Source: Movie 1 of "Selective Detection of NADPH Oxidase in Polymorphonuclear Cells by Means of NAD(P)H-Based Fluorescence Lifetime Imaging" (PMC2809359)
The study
The authors use two-photon microscopy to image neutrophils (polymorphonuclear cells, PMNs) from Balb/c mouse bone marrow with the fungus. Their main method, not used in this movie, is fluorescence lifetime imaging of NAD(P)H to study the enzyme NADPH oxidase.

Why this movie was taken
It is a preliminary, ordinary intensity recording of live PMNs mixed with the fungus at 37°C. PMNs carry cell tracker orange (red); the fungus carries FITC (green). Small round green objects are conidia (spores); the ribbon-shaped one is a hypha; the caption places conidiophores (the part of the hypha for asexual reproduction) in the right corner. Excitation 800 nm. Single panel, 3D rendering; coloured arrows show the axes. Their orientation differs between the first and last frames, so some apparent shifts come from the changed viewpoint. The caption gives one 3D image every 60 s; the printed clock advances only about 11 s between first and last frames, so the true elapsed time is unsure. No scale bar seen.

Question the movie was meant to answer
How do neutrophils behave around conidia and hyphae, and do they make contact with them, where and for how long?

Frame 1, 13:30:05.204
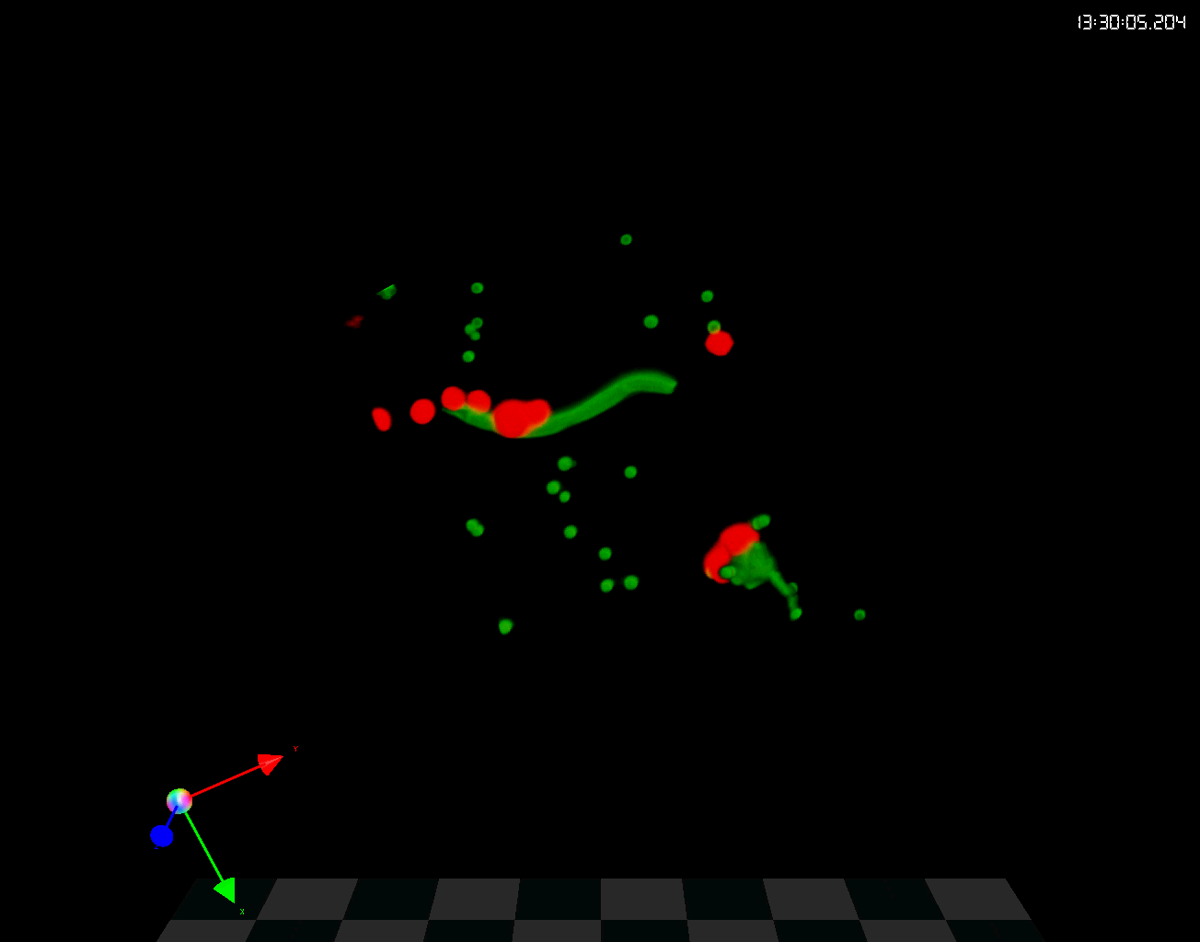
Mouse neutrophils are already attached to the larger fungal structures, while most conidia lie free. Neutrophils are a main defence against *Aspergillus fumigatus*. From other work, they crawl toward the fungus and bind it through receptors such as the integrin CR3 and Dectin-1, which recognises β-glucan. They can engulf a conidium of 2–3 µm, but a hypha is too long to swallow, so they press against its wall and attack from outside with granule contents and oxidants from NADPH oxidase. Resting conidia hide much of their β-glucan under a hydrophobin and melanin coat, which can delay recognition.

Here, two rounded PMNs sit at one end of the hypha and a larger mass, probably two or more cells, straddles it farther along; the other half is bare. Two more PMNs lie just beyond the occupied end, perhaps approaching, though one frame cannot show direction. Other PMNs cap the conidiophore, and a lone PMN abuts a single conidium. The mixed signal at these borders suggests close apposition, but the 3D projection can overlay separate objects, so engulfment is not established. Cell tracker and FITC report position, not oxidase activity or killing. The movie will test whether these contacts last and whether free PMNs find new targets.

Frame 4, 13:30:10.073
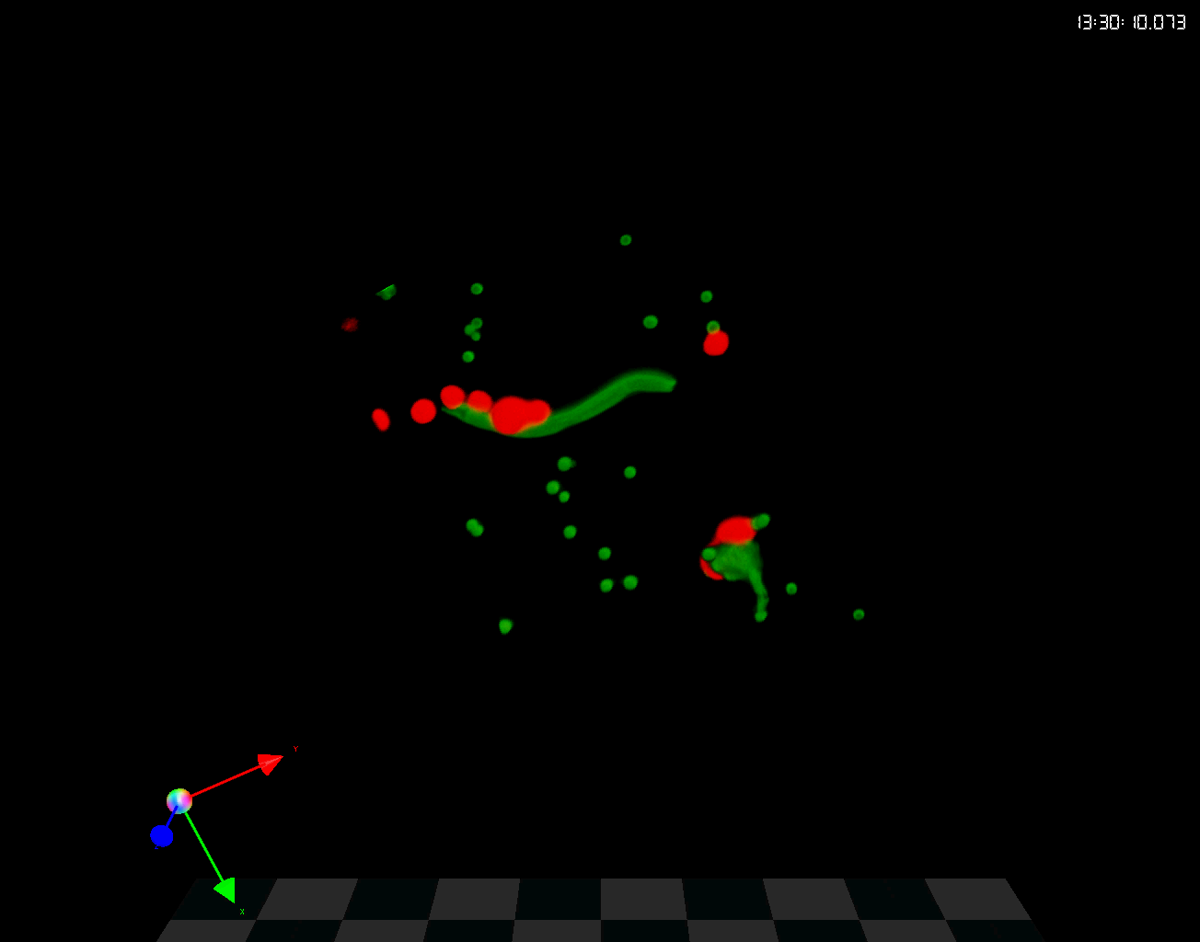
The neutrophils on the conidiophore are probably hauling it around. The fungus has no motility of its own, yet its stalk swings steadily toward the side where the PMNs sit, and a spore-sized bump on the head turns with it, so the piece pivots roughly as a unit. One conidium beside the stalk stays behind, showing it was not firmly attached. The upper PMN keeps its hold, while the lower one now shows mainly as a crescent around the head, either spreading over it or partly hidden behind it. Adherent PMNs can pull on bound targets through actin and myosin, but that force is inferred. The axes and surrounding conidia hold still, which rules out a viewpoint change and argues against bulk flow, unless those conidia are stuck down.

Contacts on the hypha persist without spreading to its bare half. The lone PMN changes outline but keeps its conidium without clear engulfment. The two PMNs beyond the hypha make no clear approach, which weakens my earlier suggestion.

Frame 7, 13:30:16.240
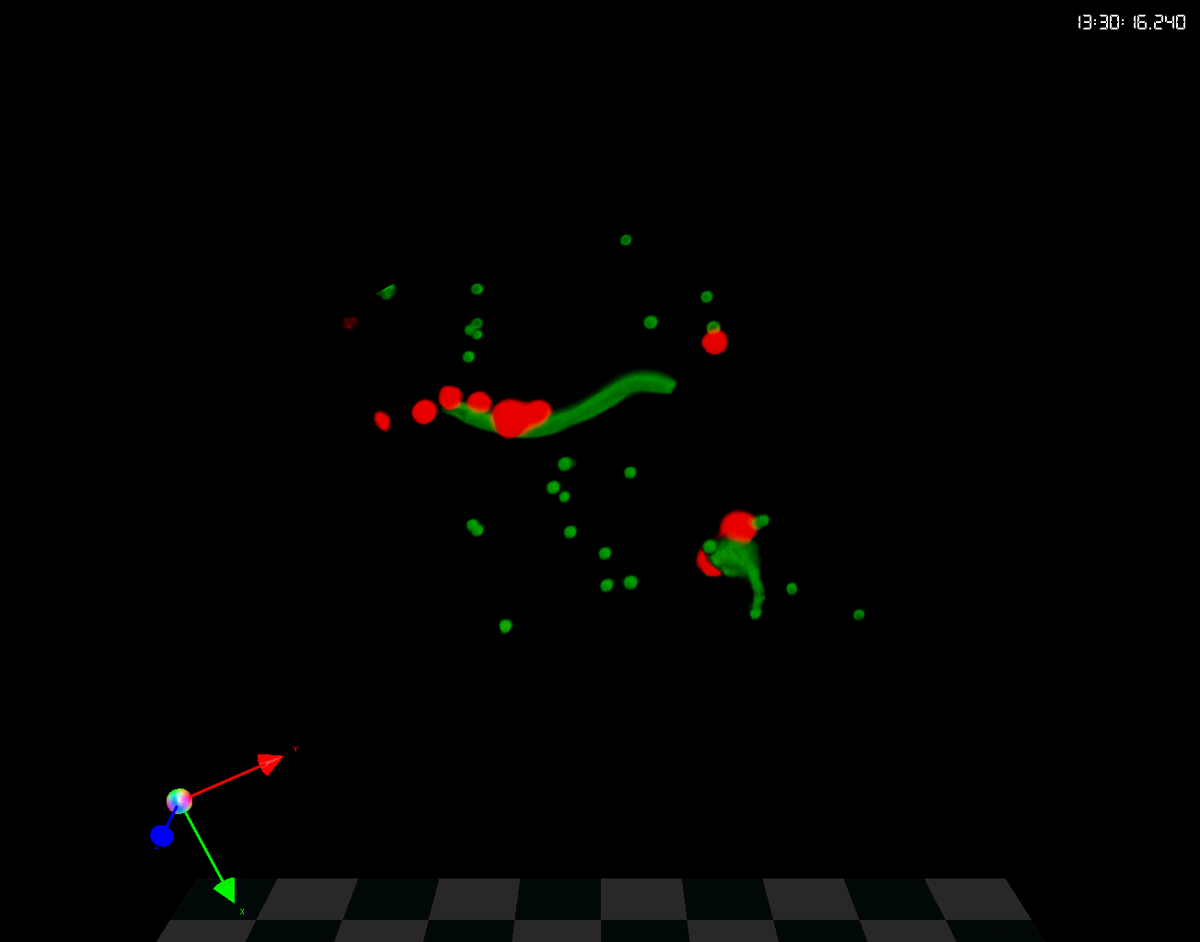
The PMNs on the conidiophore keep their grip as the piece goes on turning, but the stalk's swing nearly stops after an early step. The spore-sized bump on the head continues upward, and the lower PMN's crescent shifts outward and up alongside it, as expected of a cell bound to the head and turning with it. The crescent does not advance over the fungus, which weakens my suggestion that this cell was spreading. The upper PMN becomes rounder without letting go, and at 13:30:14.686 it briefly pushes a pointed projection, about a third of a cell diameter long, beneath the pair of conidia that abuts it. The projection is gone in the next image. It is probably an actin-driven protrusion probing the spores, though actin is not labelled and the projection appears in a single image.

The PMNs on the hypha barely move, its far half stays bare, and the two PMNs beyond it gain no ground. The lone PMN rounds up beside its conidium without clearly enclosing it. So the movie supports persistent contacts rather than new ones. If the printed clock is right, about 11 s is too short to judge engulfment; at one image per minute, its absence would mean more.

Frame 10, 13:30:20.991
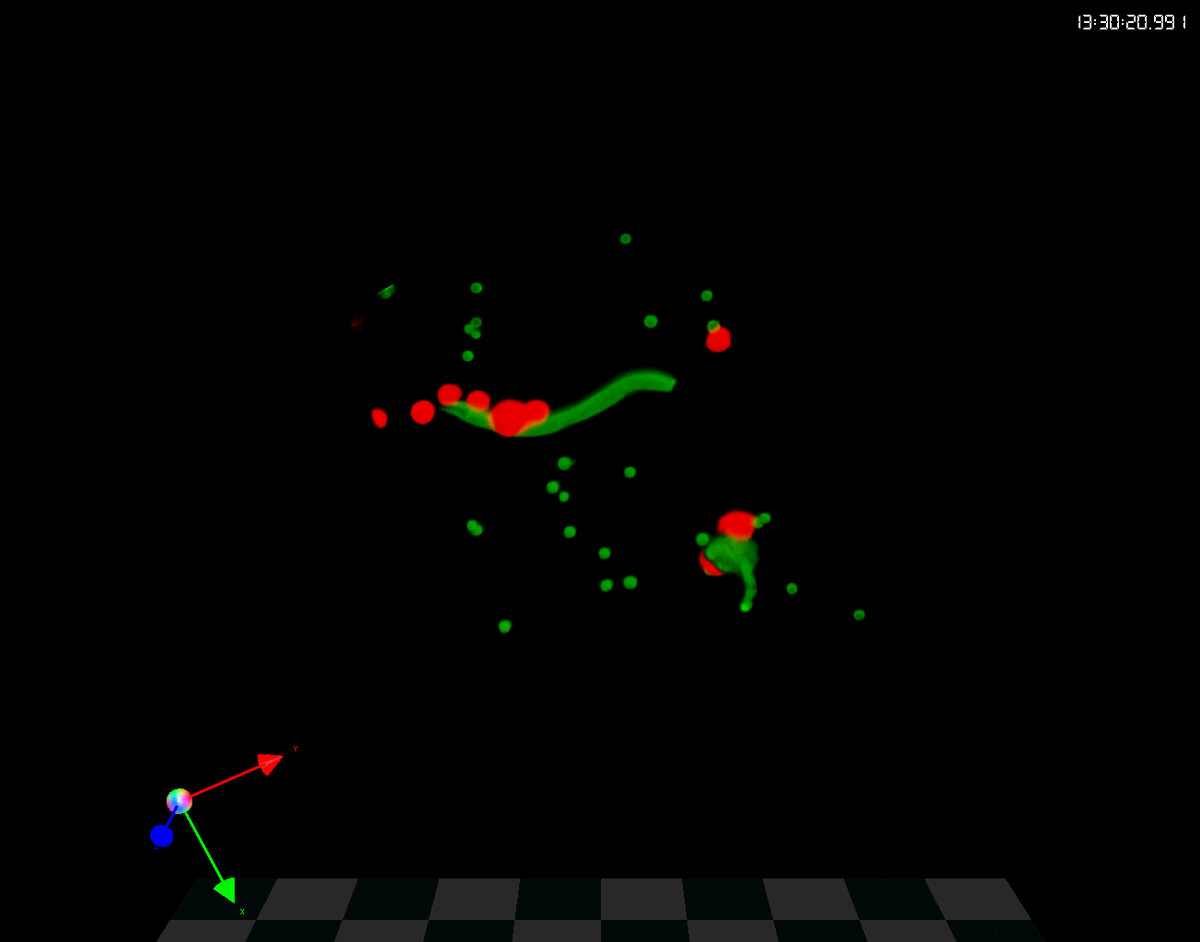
The PMNs on the conidiophore stay attached while the piece keeps turning, but not perfectly as a unit. The stalk hesitates, even swinging back slightly, then swings mainly late in the interval toward the lower PMN, as the spore-sized bump climbs outward. That PMN's crescent instead tucks inward against the head and no longer travels with the bump. This weakens my earlier idea that the cell simply turns with the head: it may be shifting its grip, or the rotating head may now hide more of it. The upper PMN's outline broadens only slightly and stays rounder than it was at 13:30:10. Changes this small could come from cortical remodelling or from the turning head exposing a different part of the cell.

The lone PMN slides around its conidium by about a sixth of its own diameter, while the conidium stays put. The cell probably crawls by actin-driven adhesion turnover while keeping contact, but it still does not clearly enclose the spore.

On the hypha, the PMNs hold their positions and the far half remains bare. The two PMNs beyond it still do not close in, so contact there does not recruit them on this timescale.

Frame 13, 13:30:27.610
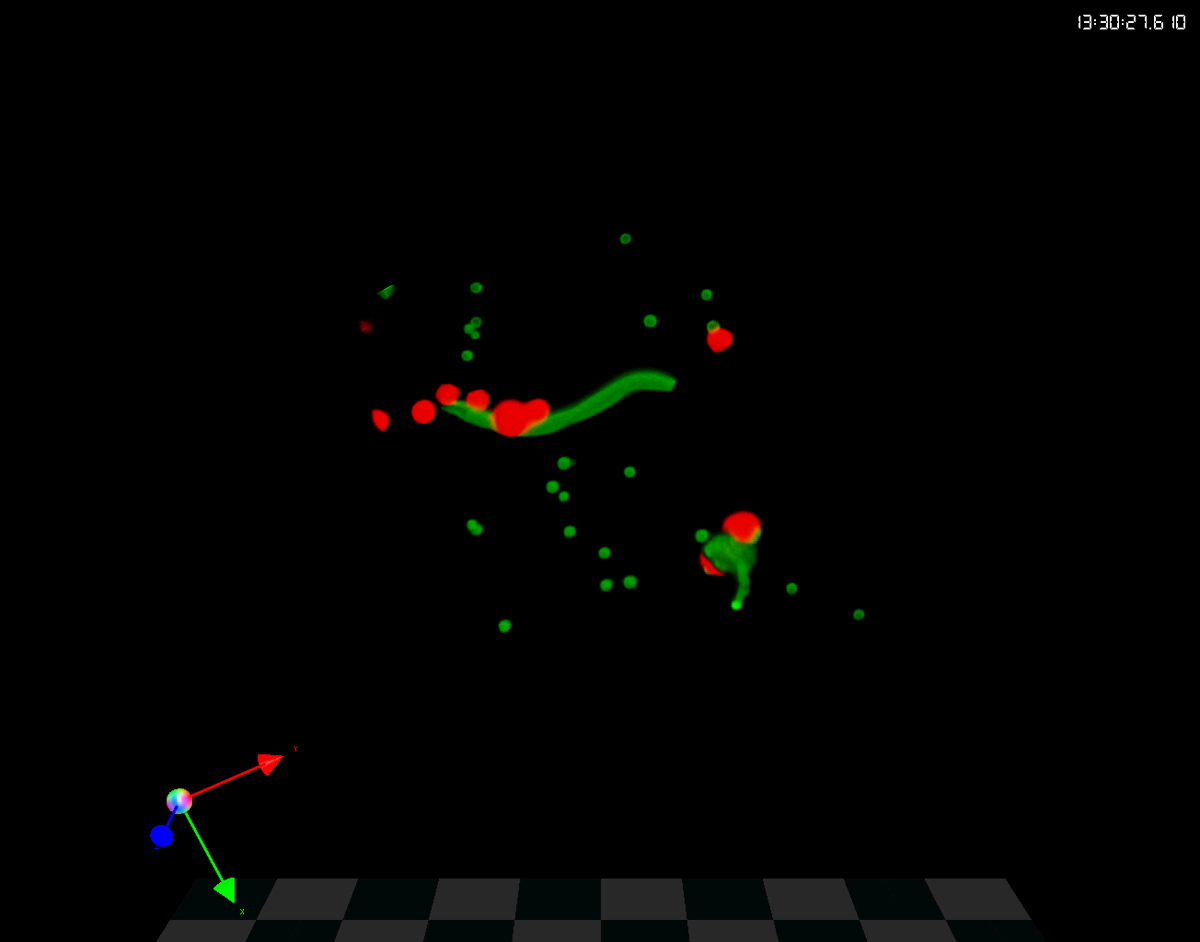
The turning assembly probably carries a pair of conidia round the side of the upper PMN, which keeps holding the fungal head. These conidia already abutted the cell. Their signal first shortens from two spore-sized bodies to one at the PMN's rim, then overlaps the cell, and ends as a patch of mixed signal at its margin beside the border with the head. A pair seen increasingly end-on would shorten in this way, and the stalk, the bump and the PMN all shift in the same rotational sense. Nearby free conidia stay put, which argues against drift or a changed viewpoint and suggests the pair is bound to the cell or the head. From other work, actin pushes a phagocytic cup around a bound spore, which then sinks into a phagosome. Uptake is therefore possible here, but overlap alone does not show it.

The conidiophore stalk keeps swinging toward the lower PMN, whose crescent holds. The lone PMN keeps its conidium, and contacts on the hypha persist. A faint PMN farther out regains the brightness it had lost and moves by less than half a cell diameter toward the occupied end. It is probably moving through the edge of the imaged volume, but reaches no target.

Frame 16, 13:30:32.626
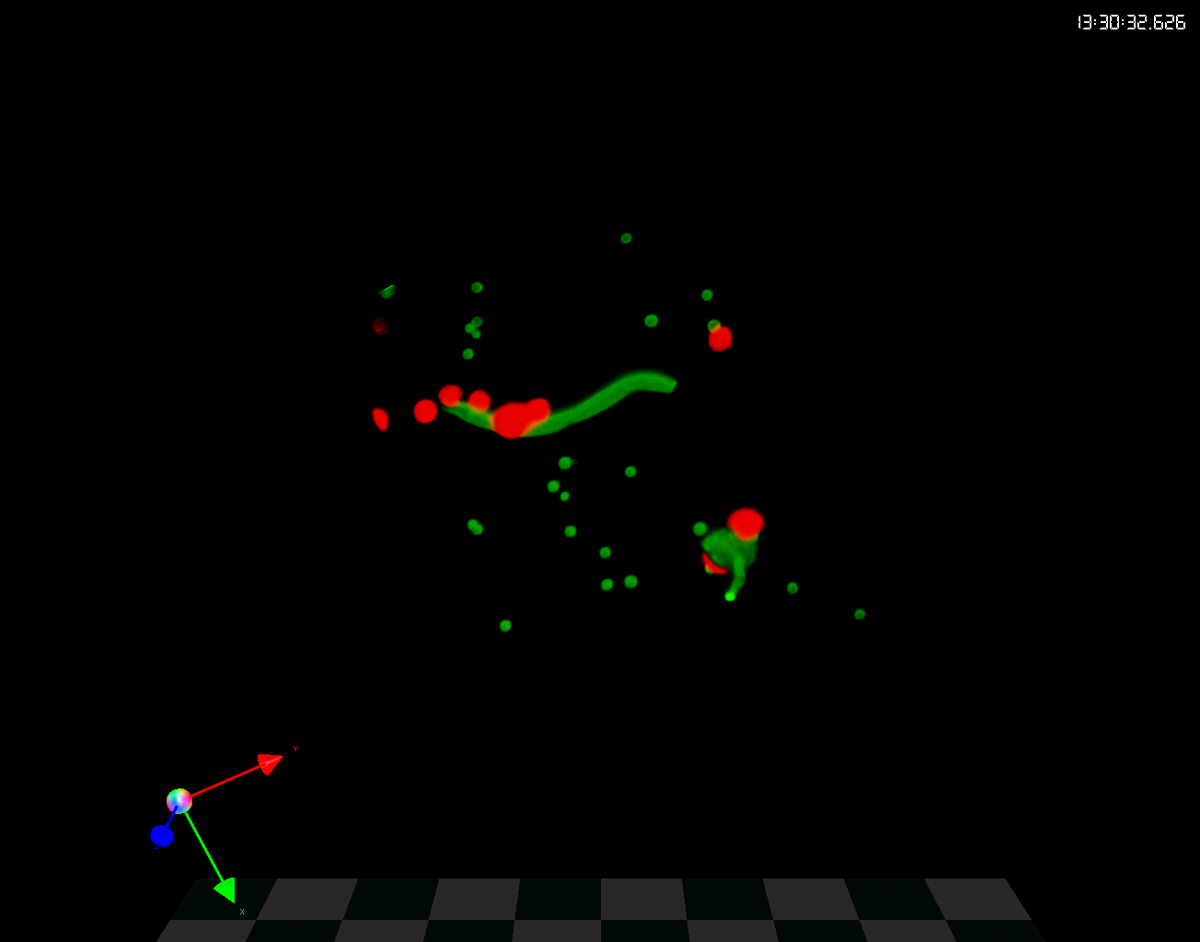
The upper PMN on the conidiophore does not clearly take in the conidia it overlapped. The mixed patch at its margin slides toward the cell's border with the fungal head and narrows to a thin rim there as the cell shifts outward and rounds up. A mixed sliver remains at that border, so the spore signal is not lost. The turning cell has probably carried the conidia round to its far side, where its bright tracker hides them in this view. A phagosome pressed against the border could look the same, so uptake is neither shown nor excluded.

The head, its spore-sized bump and the upper PMN turn in the same sense as the stalk, which takes its largest step midway. The lower PMN's crescent lags, supporting my idea that its grip shifts or slides, although the head could still be hiding it.

The faint PMN advances by about half a cell diameter while most conidia stay nearly fixed, so it is probably migrating. Its brightness rises and then falls back, so it gives no clear trend in depth, and the cell reaches no target. The lone PMN and those on the hypha keep their contacts.

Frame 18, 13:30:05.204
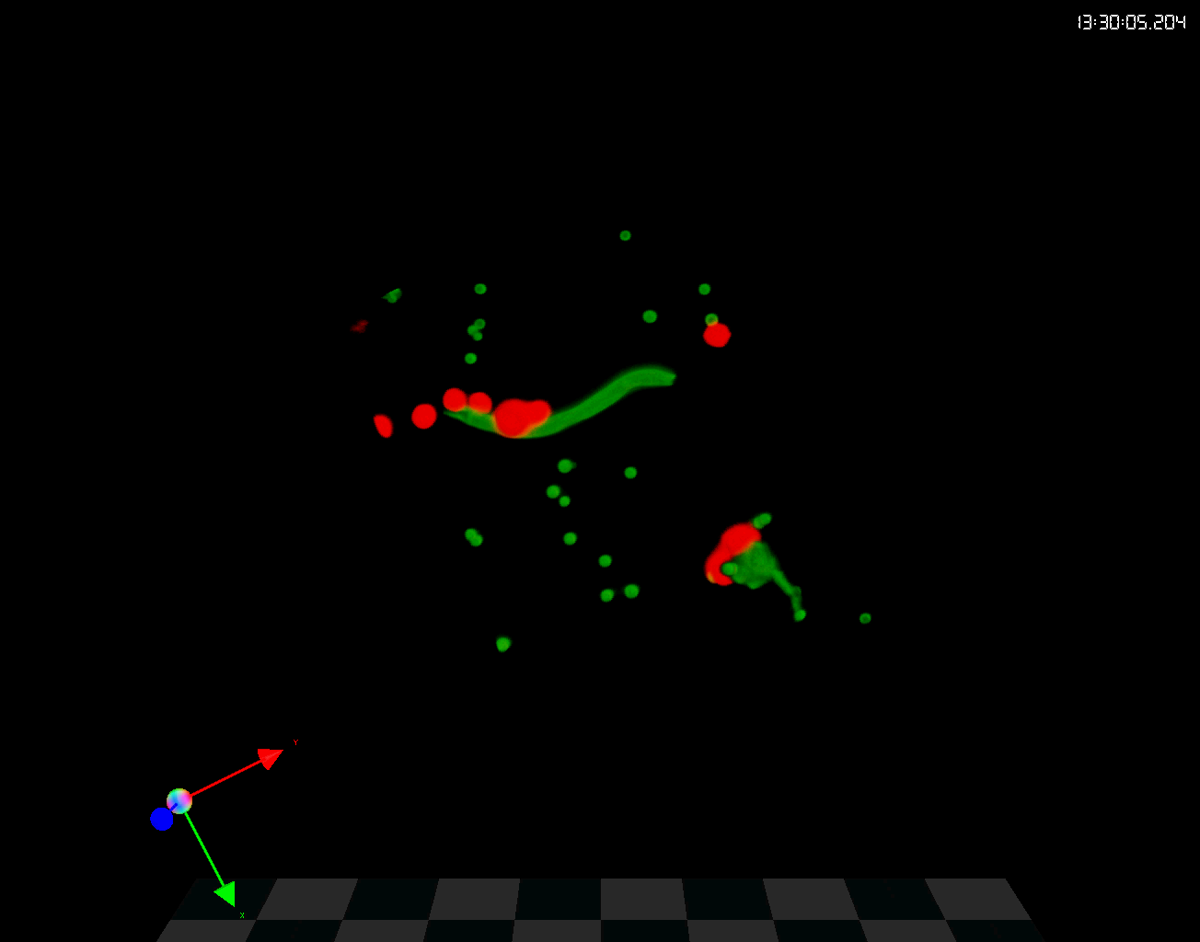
The recording has returned to its first time point, so the neutrophils have not released their targets or reversed course. The clock jumps back to 13:30:05 and the whole starting arrangement reappears at once: the conidiophore stalk is swung back out, the paired conidia lie outside the upper PMN again, and the faint PMN is at its outer position. The conidia are therefore not being expelled. The viewpoint is slightly tilted this time, but too little to explain the conidiophore's turn.

In the last image before the reset, the conidiophore was still turning, though at only about a quarter of its opening pace, while the faint PMN crept farther inward and brightened without reaching a target.

Seeing start and end together, the lower PMN first cups the spore-sized bump but has lost it by the end, which could mean a shifting grip, although the turning head also hides much of the cell. The contacts with the hypha, conidiophore and lone conidium last the whole sequence, about 29 s by the clock or roughly 16 min at one image per minute. That favours stable adhesion over brief probing.

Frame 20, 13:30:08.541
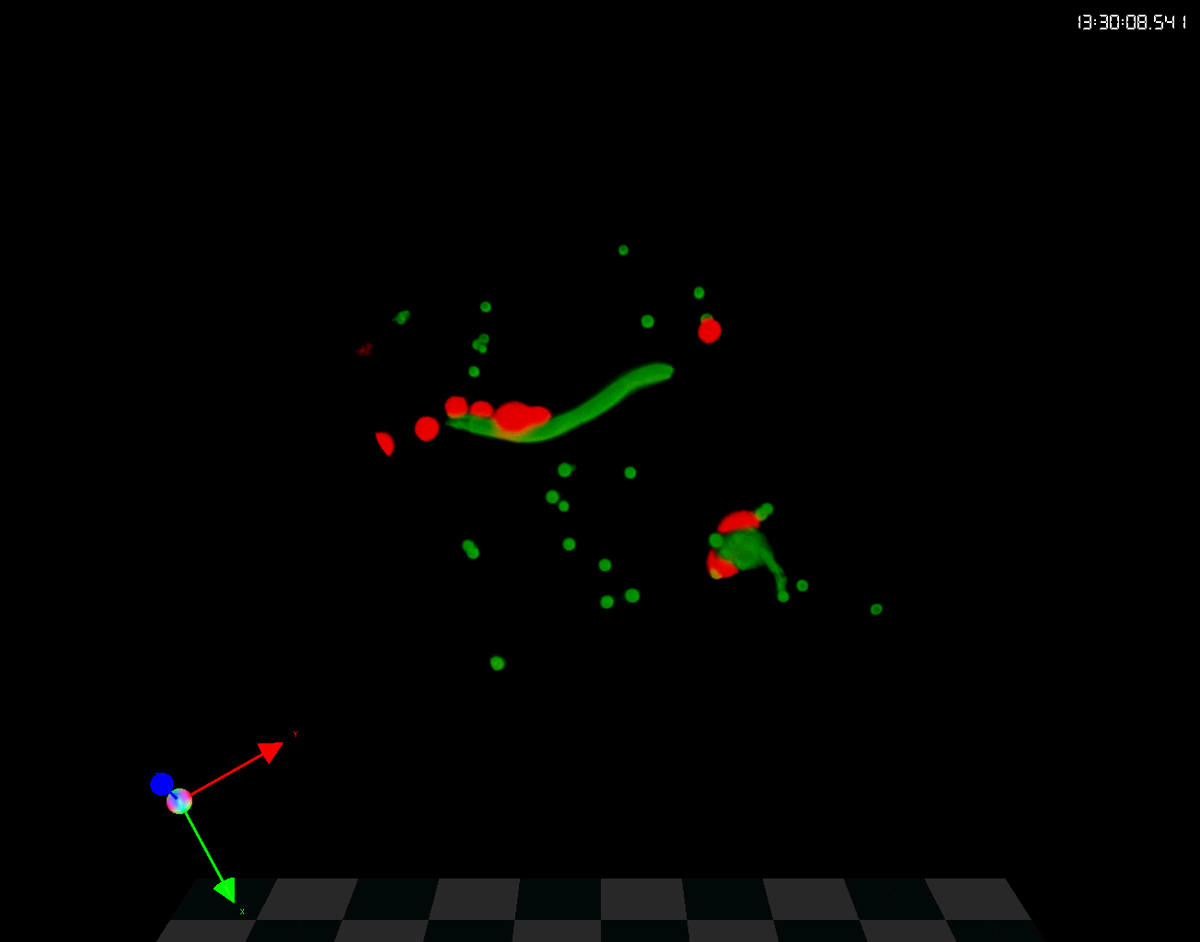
The replay repeats the opening seconds, so no new event occurs, but the moving viewpoint gives a second look at how the neutrophils hold the fungus. The clock runs through the same seconds as before, while the axes tilt and even free conidia shift with depth.

The PMNs on the hypha probably lie against one face rather than wrapping it: as the view tilts, the large mass rises relative to the hypha and exposes more wall, with mixed signal still along their border. That fits adhesion to a target too large to engulf.

The conidiophore's turn holds up, since its stalk tip moves toward the lower PMN while the nearby outer conidium shifts the opposite way. Its spore-sized bump rises between the two PMNs, which now appear as separate caps gripping opposite sides of the head.

The lone PMN overlaps its conidium more, but tilt could cause this, so it is not evidence of engulfment. The faint PMN shifts with a neighbouring conidium, so this interval shows no independent migration.

